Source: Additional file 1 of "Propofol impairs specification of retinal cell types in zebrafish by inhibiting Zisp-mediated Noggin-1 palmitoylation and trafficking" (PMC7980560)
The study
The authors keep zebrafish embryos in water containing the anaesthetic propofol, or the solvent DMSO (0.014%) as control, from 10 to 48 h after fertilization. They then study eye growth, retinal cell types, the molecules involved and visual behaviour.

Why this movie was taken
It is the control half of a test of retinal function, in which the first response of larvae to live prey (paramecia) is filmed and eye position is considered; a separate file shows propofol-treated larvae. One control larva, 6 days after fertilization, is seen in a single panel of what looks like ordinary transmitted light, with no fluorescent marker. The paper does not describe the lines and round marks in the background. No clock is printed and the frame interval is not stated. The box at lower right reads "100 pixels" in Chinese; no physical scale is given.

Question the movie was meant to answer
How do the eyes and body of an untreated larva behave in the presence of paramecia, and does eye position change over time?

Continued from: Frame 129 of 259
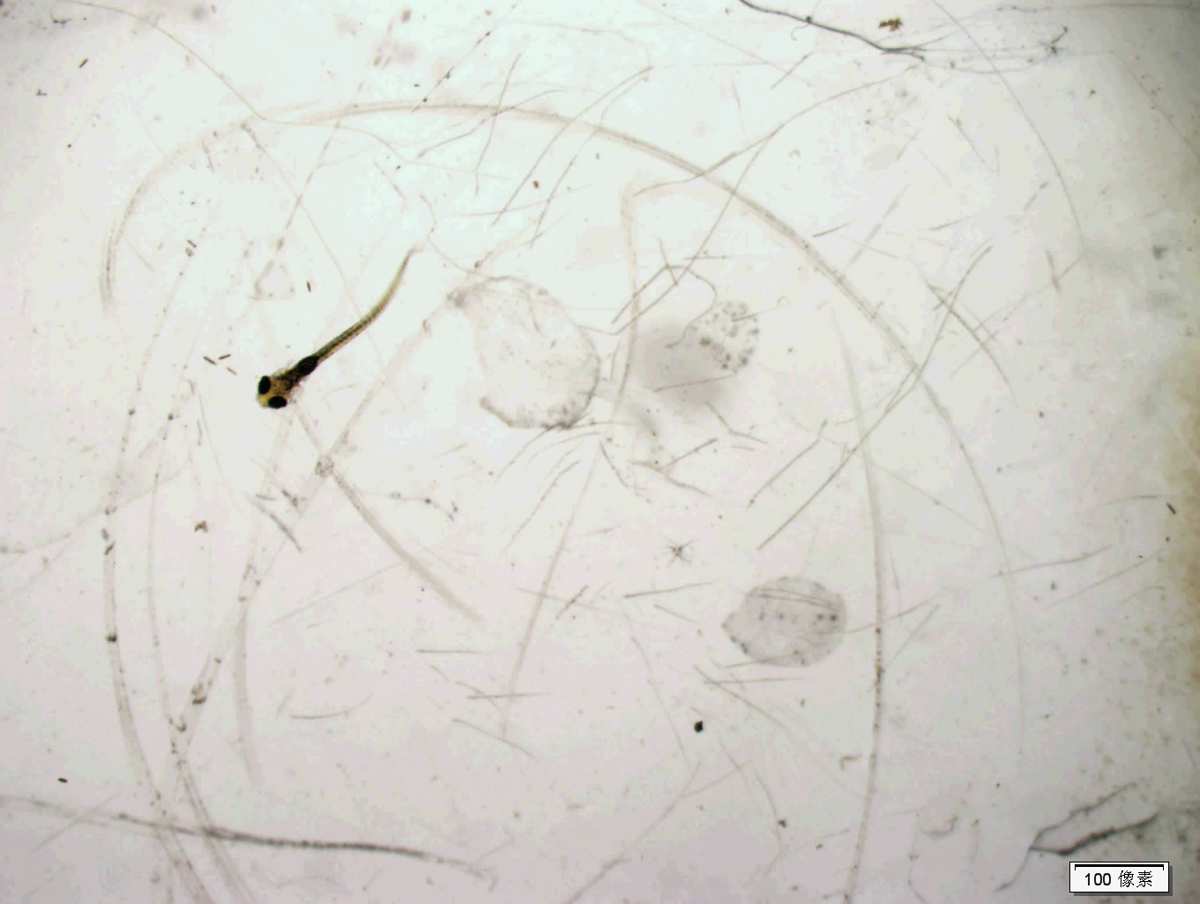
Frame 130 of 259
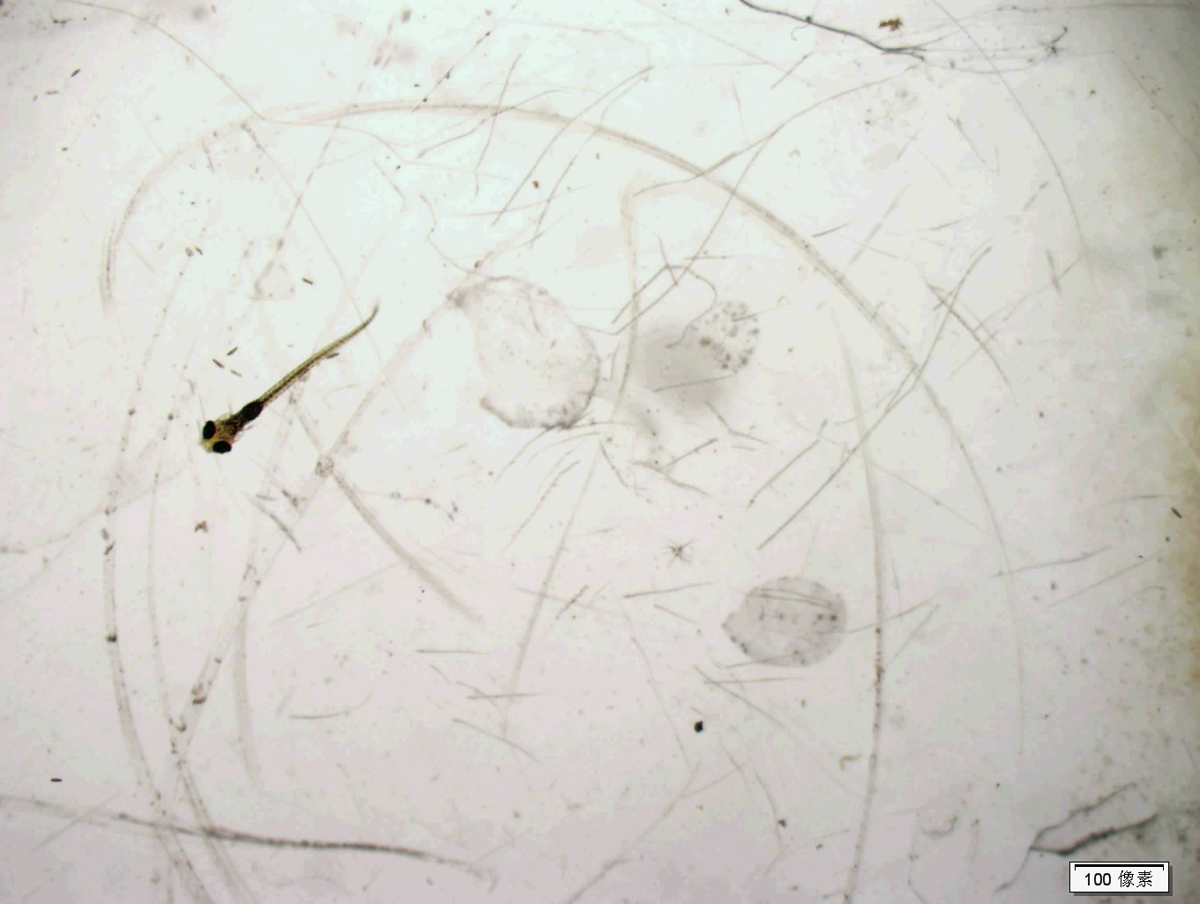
The larva converts the tail hook into a fast forward swim, advancing about a third of a body length between consecutive frames with almost no change in heading. Its tail has largely straightened, leaving only a slight bend at the tip, so opposing trunk muscles have probably counter-stroked, too quickly to be seen here.

The swim shows that the strike very probably missed. As the trunk moves off, a paramecium appears beside the tail less than a tenth of a body length from where the target was last seen at the snout. The body had covered that place since the lunge, and with this rod all the paramecia seen nearby before the strike are accounted for. Had the target been swallowed, it would have travelled forward with the mouth. It was therefore most likely pushed under or over the head and passed by.

The larva also runs past the loose cluster, now beside and behind its head, so the hook did not lead to pursuit of those cells. The eyes nevertheless stay converged at about 70°, so the hunting posture of the eyes continues although the body is moving away from all the visible prey nearby.

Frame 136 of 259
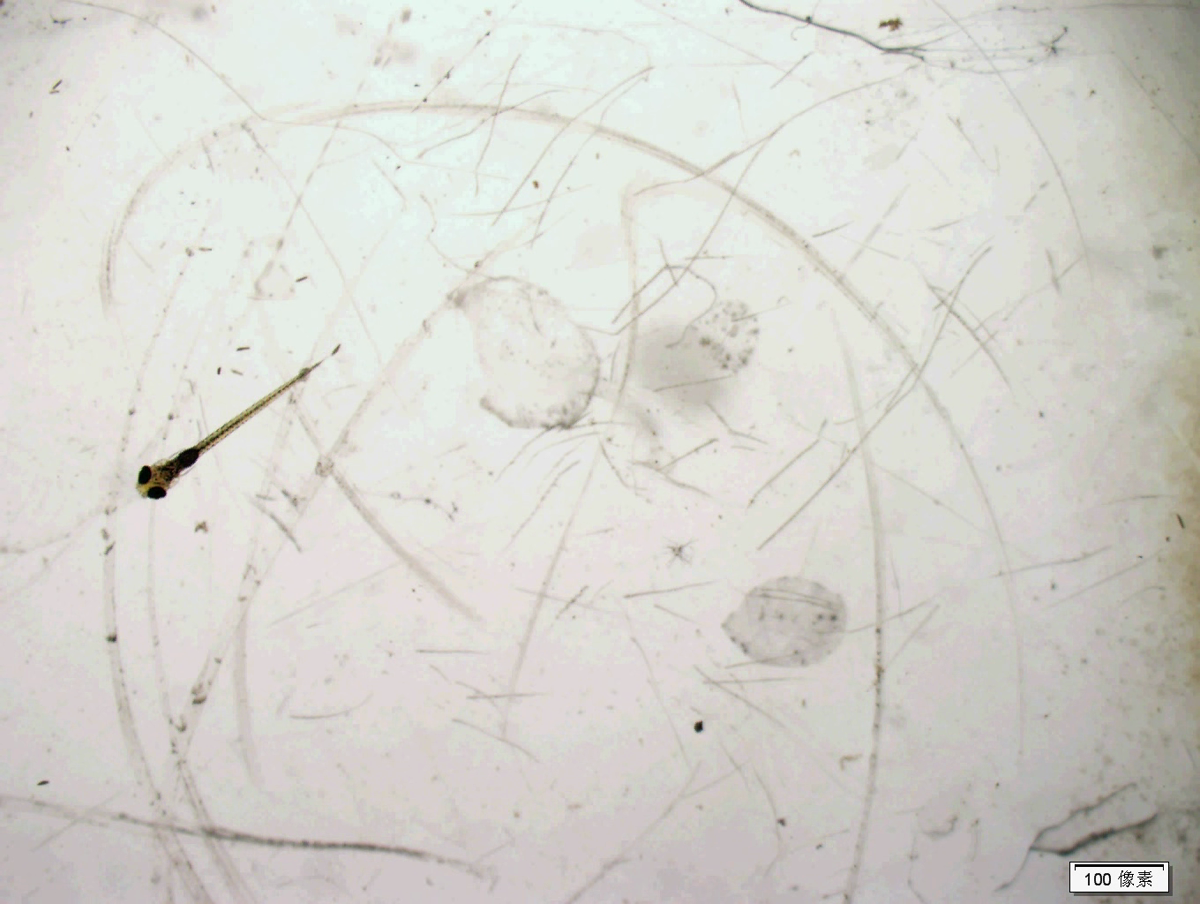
The larva keeps swimming away from the paramecium cluster, probably coasting out of the previous bout and then firing another. It first glides less than one-tenth of a body length while its tail straightens, then surges about a quarter of a body length as opposite curves appear along the rear tail. That shape fits alternating left and right muscle contraction passing toward the tip. It then slows and the tail straightens again. Images repeat in pairs here, so brief apparent stops are not real pauses, and the tail-beat rate cannot be read.

Heading changes by only a few degrees, and no prey is clearly engaged ahead, which favours forward cruising over prey steering. The cluster's paramecia spread apart beside and behind the trunk.

The missed paramecium now lies at the tail tip, slightly shifted and turned by its own cilia or the tail's wake. The eyes remain converged at about 67–70°, so the predatory eye posture outlasts the failed strike by at least two bouts without a visible target. Convergence here reports that the hunting state has not yet been switched off, not that prey is being tracked.

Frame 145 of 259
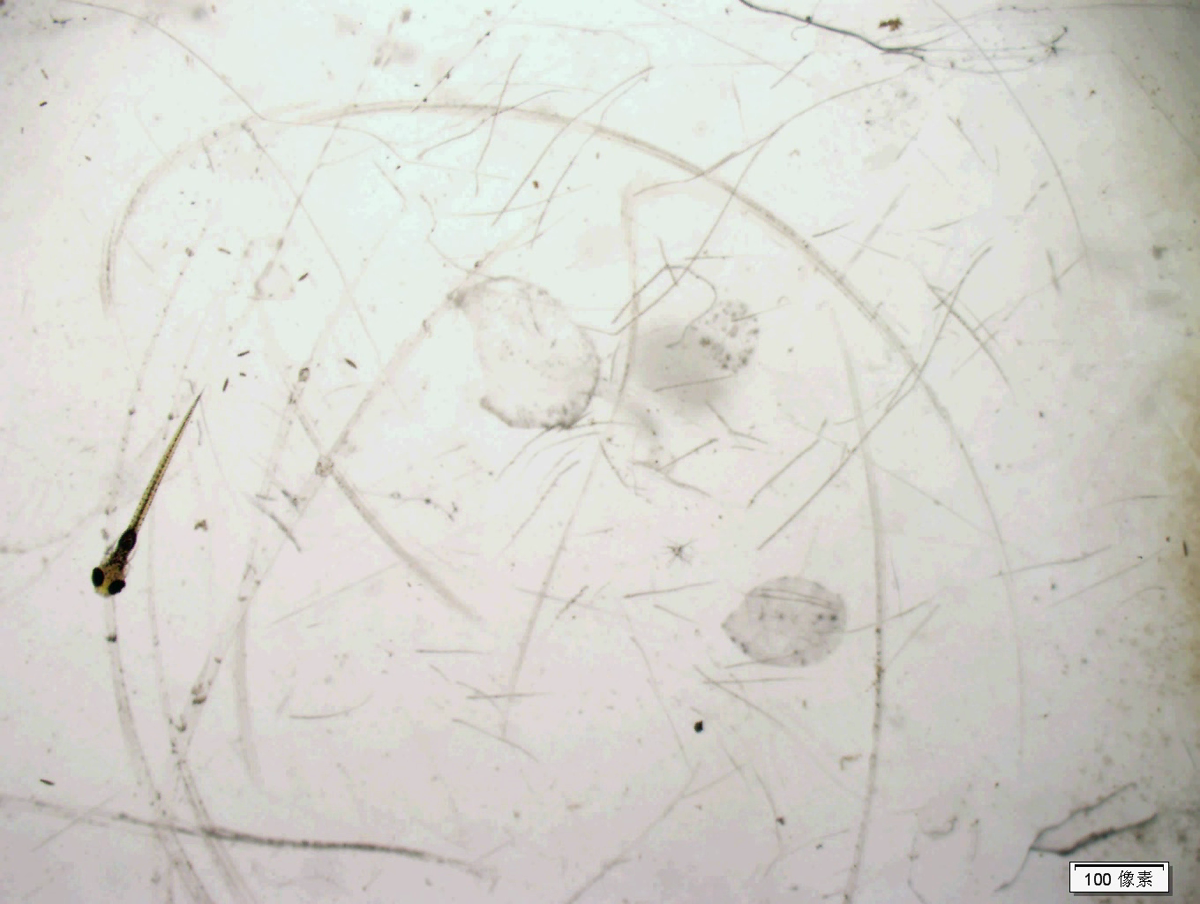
The larva ends its glide and fires a turning bout during which its eyes begin to diverge, the first step out of hunting posture. It coasts about a tenth of a body length with a straight tail and the eyes still at about 67°. The rear tail then bends toward the cluster's side, and the head swings away as the body forms an S. Trunk muscles on opposite sides are therefore probably active at different levels along the body. Heading changes by roughly 25–30°, more sharply than in the preceding cruise, and the larva advances nearly two-fifths of a body length more before the tail straightens.

Both eyes swing outward with this turn, and their summed angle falls to about 53°, still well above the 30–35° seen before the hunt. In other work, divergent eye movements close hunting sequences after strikes or abandoned pursuits (PMC7618497), so the larva is probably giving up, though only partly so far.

Small dark marks close to the snout on the side it turns toward have kept the same place from the start, so they are debris and not prey. No strike or capture is visible, and a routine or abort turn fits best. The cluster's paramecia lie around and beyond the tail tip, while the missed rod reorients but travels little.

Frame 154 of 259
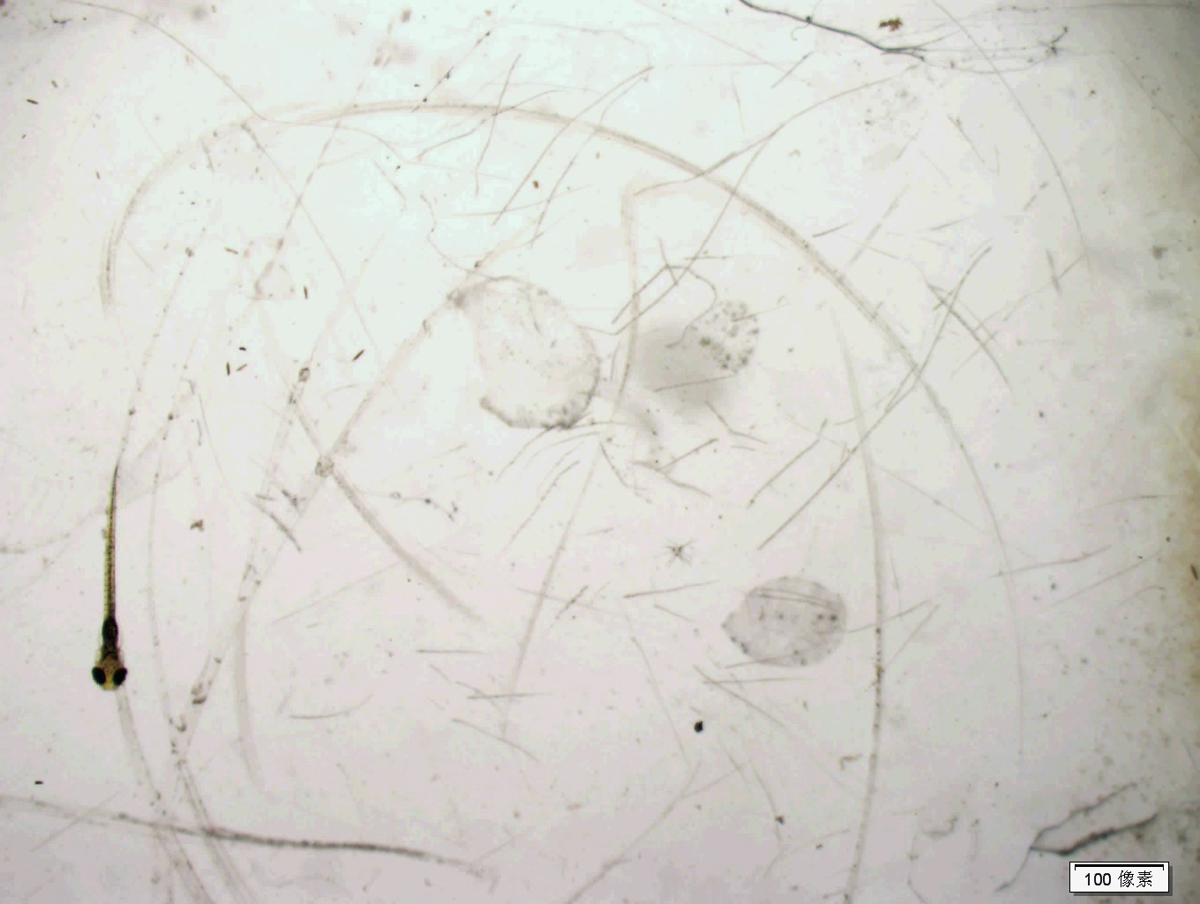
The larva pauses and then fires another swim bout, turning its head roughly 25° and advancing about two-fifths of a body length. It holds nearly still with a straight tail before its body forms an S, with the rear tail curling away from the side it turns toward. Unequal left and right muscle drive along the trunk probably swings the head, and the following thrust carries the larva forward until its tail straightens.

The turn brings the larva almost into line with a small dark mark that lay just ahead and to one side, and its head then passes over it. This mark did not move beforehand, so debris is more likely than a paramecium, and no capture can be read from its being covered. The only clear rod now ahead lies off the larva's line, which argues against pursuit of that one.

The old cluster keeps reorienting behind the tail. The eyes hold at about 53° through the pause and end near 48°, intermediate between the strike and rest; motion blur hides their angle during the swim itself. This partial convergence without a target fits a hunting state that is fading, while the body is already cruising.

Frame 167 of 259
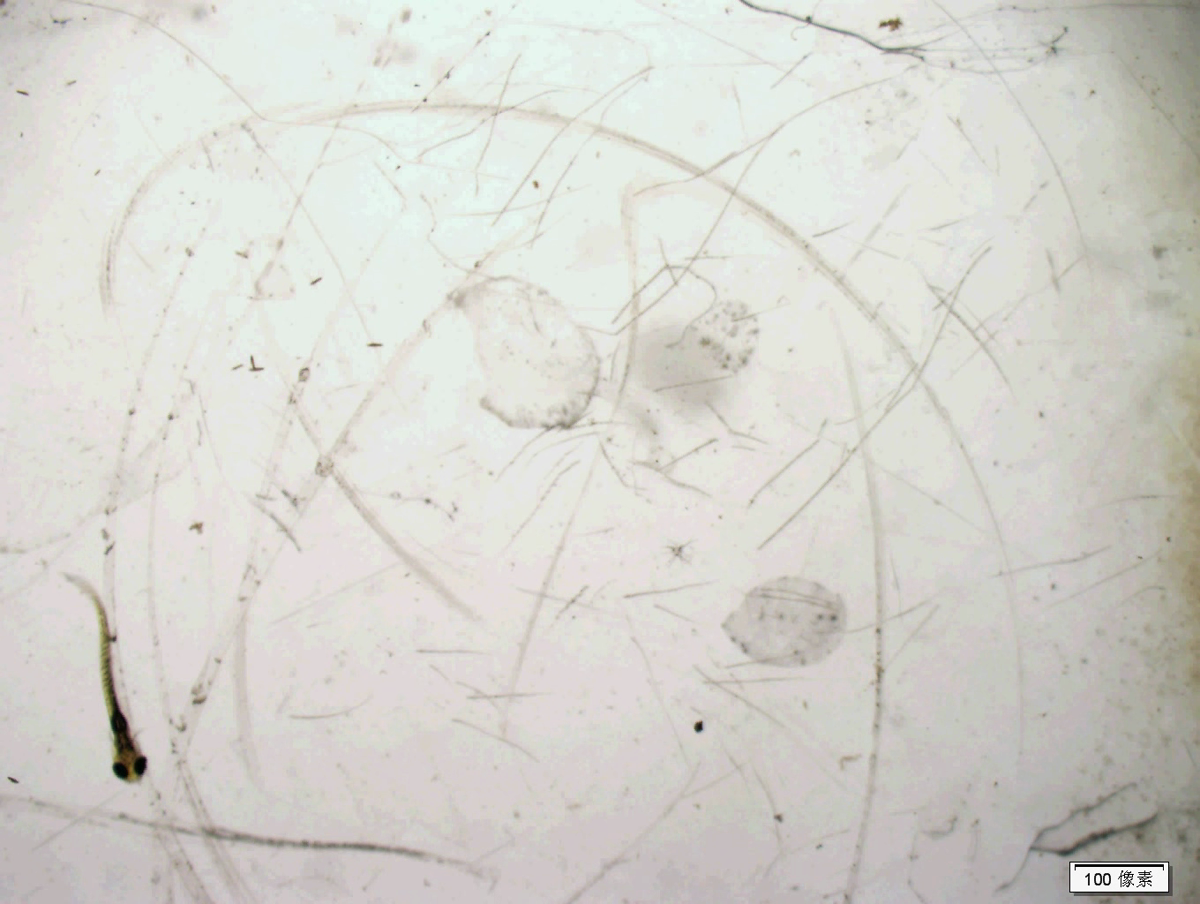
The larva goes on cruising in separate bouts rather than pursuing the prey it could reach. It glides about one-twentieth of a body length with a straight tail. It then fires a bout, curling the rear tail toward the side of the lone rod ahead while the head swings roughly 10–15° the other way. The swim carries it forward about a quarter of a body length before the tail straightens and the larva almost stops. At the end the tail curls again to the same side with only a small advance, so spinal circuits have probably just begun another bout.

The turn is away from that rod, probably a paramecium, which shifts off and ends up to one side. This weakens prey orienting and favours a routine turn. Dark marks uncovered along the larva's path stay in place, supporting debris rather than prey there.

The old cluster keeps reorienting far behind. The eyes stay at about 47–49° whenever they are sharp, so they neither reconverge on the lone rod nor finish returning to the 30–35° of rest.

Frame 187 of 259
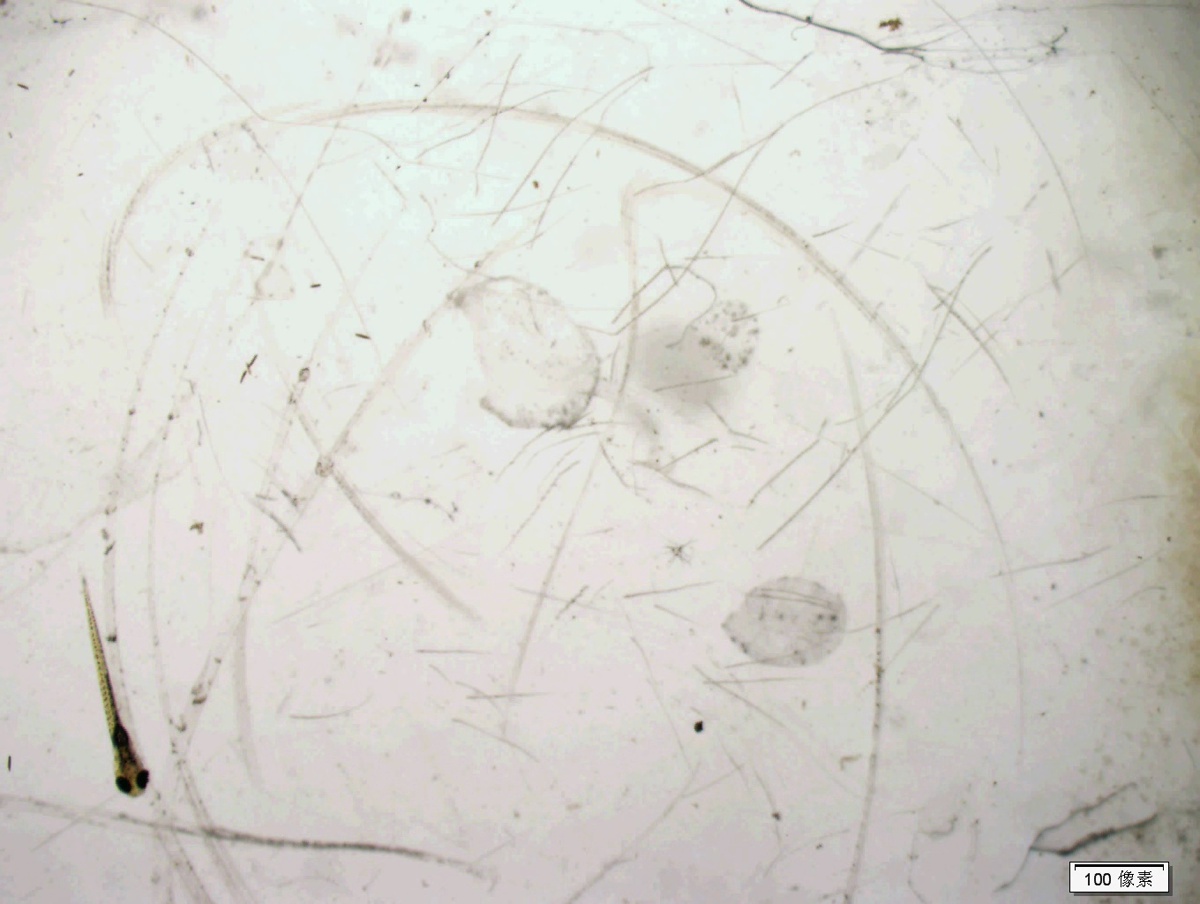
The larva's swim circuits fall quiet again, and it returns to rest. Its curled tail straightens early while the body advances less than one-tenth of a body length with almost no turn. It then holds its place, heading and straight tail for most of the interval. The curl I read as a new bout was therefore very brief and weak, or perhaps a last stroke of the previous swim.

Prey is still available. The rod about half a body length to one side of the head, probably a paramecium, shifts away, then returns and rotates while the larva stays still, which supports self-propulsion. The larva makes no orienting turn or J-like tail bend toward it. A target well to the side and slightly behind, low hunting drive, or a normal pause between bouts would all fit.

The eyes hold steady at about 47°, between the 70° of the strike and the 30–35° before the hunt. The body is at rest but the eyes are not yet fully back in their resting posture. The distant cluster keeps pivoting, its rods now crossing one another.

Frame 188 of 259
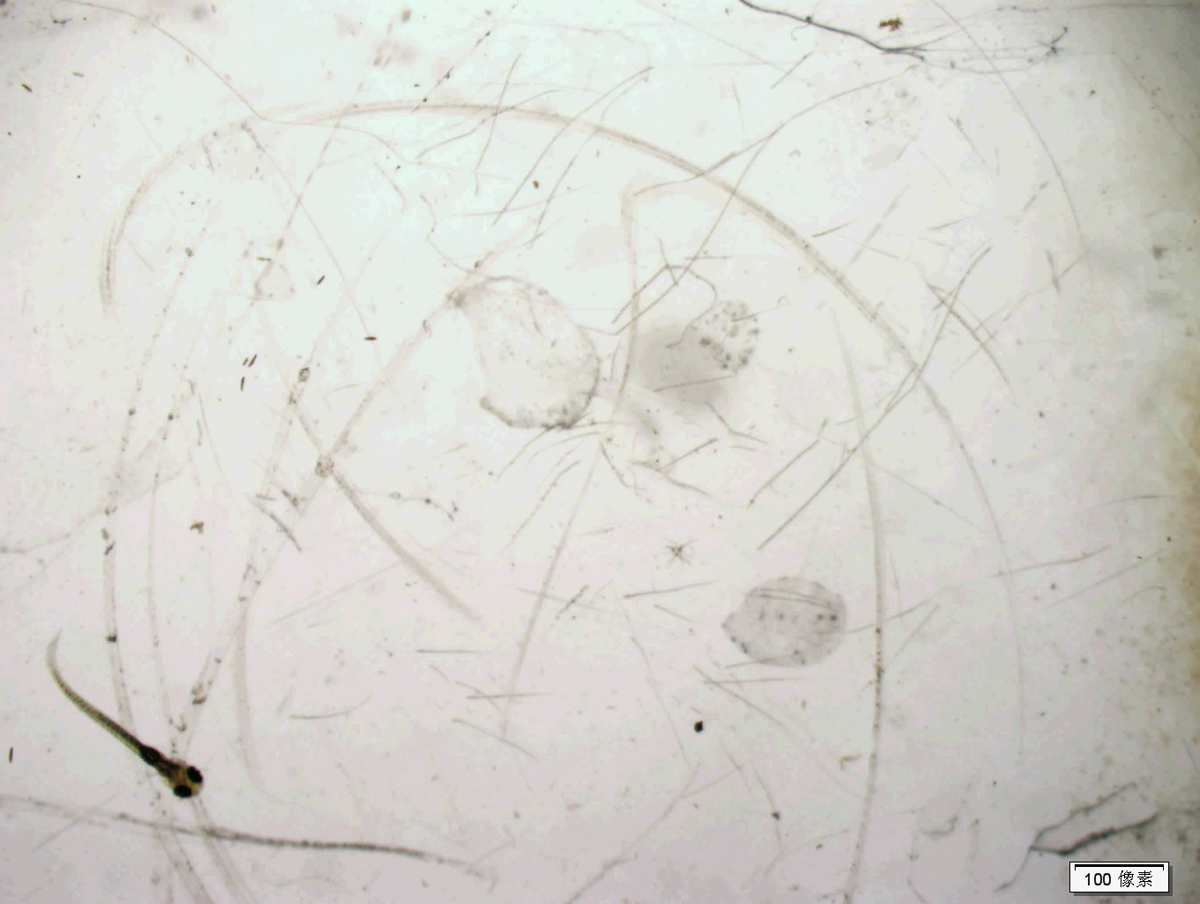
The larva breaks its rest with a fast turning bout and at the same moment returns its eyes to rest. The turn is away from the rod that lay beside it, probably a paramecium. Its head swings roughly 40° and shifts about a quarter of a body length between consecutive frames, while the body forms a shallow C, concave toward the side it turns to. That single curve, with the tail tip curled the same way and faintly blurred, fits strong motor-neuron drive to the trunk muscles on that side. It differs from the opposite curves of the earlier S-bends. No counter-stroke is visible yet.

Both eyes rotate outward with the turn, and their summed angle drops from about 47° to 30°, the value seen before the hunt. In other work, divergent saccades switch larvae out of the high-vergence gaze used for hunting (PMC7618497), so this probably ends what remained of that state.

The rod has barely moved and is now farther off the larva's line, and no clear prey lies along the new heading. A spontaneous routine turn, or avoidance of an unseen stimulus, therefore fits better than prey orienting. The bend is milder than a typical escape C-start, though its peak could fall between frames.

